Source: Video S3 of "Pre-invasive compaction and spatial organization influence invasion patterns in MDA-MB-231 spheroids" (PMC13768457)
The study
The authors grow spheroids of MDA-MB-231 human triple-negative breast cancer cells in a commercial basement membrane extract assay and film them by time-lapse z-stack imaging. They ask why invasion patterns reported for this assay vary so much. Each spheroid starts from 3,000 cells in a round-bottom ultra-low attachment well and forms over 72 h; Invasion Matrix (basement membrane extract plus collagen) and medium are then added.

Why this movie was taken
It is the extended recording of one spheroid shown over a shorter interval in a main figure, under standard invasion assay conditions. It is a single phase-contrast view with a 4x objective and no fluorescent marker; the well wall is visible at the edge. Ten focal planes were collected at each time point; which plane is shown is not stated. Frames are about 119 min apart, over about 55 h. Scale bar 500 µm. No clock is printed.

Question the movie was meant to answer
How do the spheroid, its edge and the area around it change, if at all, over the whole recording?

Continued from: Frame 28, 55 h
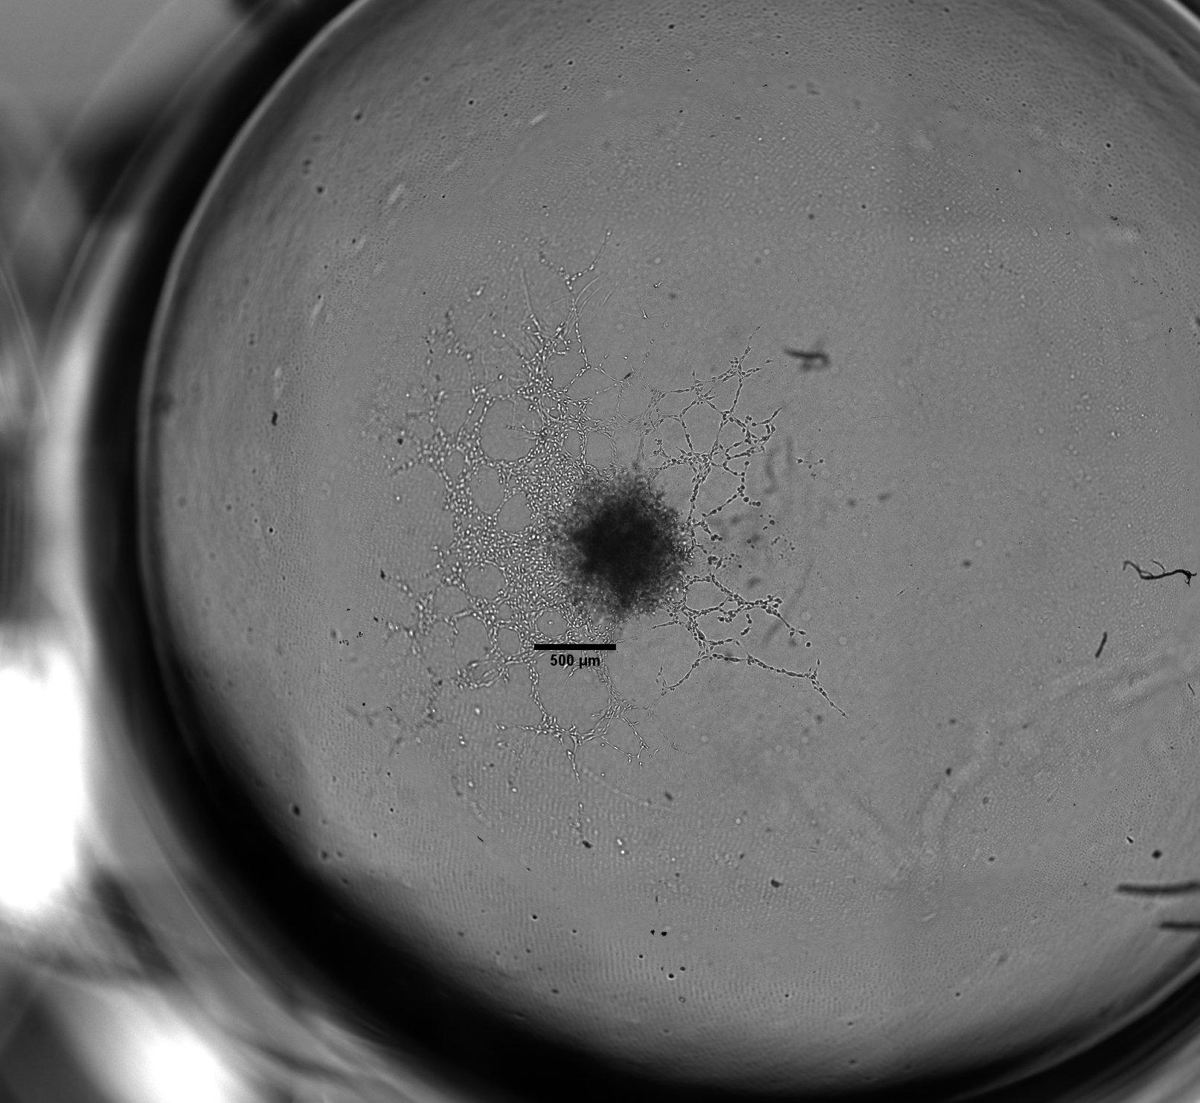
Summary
MDA-MB-231 cells are known to adhere weakly to one another and to invade by gripping matrix through integrins, pulling with actomyosin and sometimes cutting a path with proteases; none of these molecules is visible here. At 0 h the cells form an aggregate about 600 µm wide with a loose, lobed flank, which rounds up by 4 h. Spindle-shaped cells leave that flank from 2–4 h, reach about 250 µm by 8 h and fan out 450–500 µm by 16 h. The compact flank follows with beaded strands, clearly by 18 h. The fastest strands advance near 45 µm/h while neighbours lag, reaching about 1.3 mm on the fan side by 37 h. From about 43 h, fan-side strands join sideways into a network with open gaps, and the opposite flank does so widely by 49–51 h, although leaders on both sides keep advancing, to almost 1.6 mm and 1.4 mm. Throughout, small bodies in the gel move toward the spheroid. The core widens slowly from about 8 h and its rim becomes bristly from 47 h, bringing it to about 760 µm at 55 h.

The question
All three change. The spheroid first rounds up, then widens slowly through the main outgrowth and grows a loose rim by 55 h, while its centre shifts about 120 µm away from the fan. Its edge goes from lobed to smoother with projecting cells, and finally to a fuzzy halo. The surrounding area fills with cells, lopsidedly at 16 h, as strands on both flanks at 31–39 h, and as networks at 55 h. The gel itself is drawn inward: bodies within about 0.7 mm move from the first hours, those beyond 1 mm mainly after 18 h, and one at 1.4 mm travels about 330 µm by 55 h. Fold-like bands appear near the well wall at 16 h and spread. The blurred material that stays put moves with the floor marks, so it probably is not in the gel. The movie answers clearly for outline, spread and gel movement, but only partly for mechanism: one plane and one spheroid cannot separate gel invasion from floor crawling, or migration from division.

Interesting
First, the flank that was loose at 0 h invaded first. Poor compaction may leave cells freer to leave, contributing to variable assay results. The sequence is clear, but the cause is uncertain with one spheroid. Scoring initial edge looseness in many spheroids against the direction of first outgrowth would test it.

Second, fan-side cells look pale and crowded, while opposite-flank cells form dark, beaded chains. They may occupy different depths, perhaps floor and gel, and so move differently; in another spheroid of this study, web-like and radial forms appear in different focal planes. The contrast difference is clear, but focus alone could cause it. The other focal planes, or confocal imaging of labelled cells and collagen, would decide.

Third, inward gel movement starts in the first hours, about as early as the first invading cells, and its zone widens as strands spread. Other tumour spheroids contract collagen before invading, and cutting that tension reduces invasion (PMC4896628). Here tension may help straighten paths and later turn strands into networks. I am confident of the movement, but not of the force behind it or its effect. Beads in the gel with myosin inhibition would test this; nuclear tracking with a proliferation block would test the late halo.

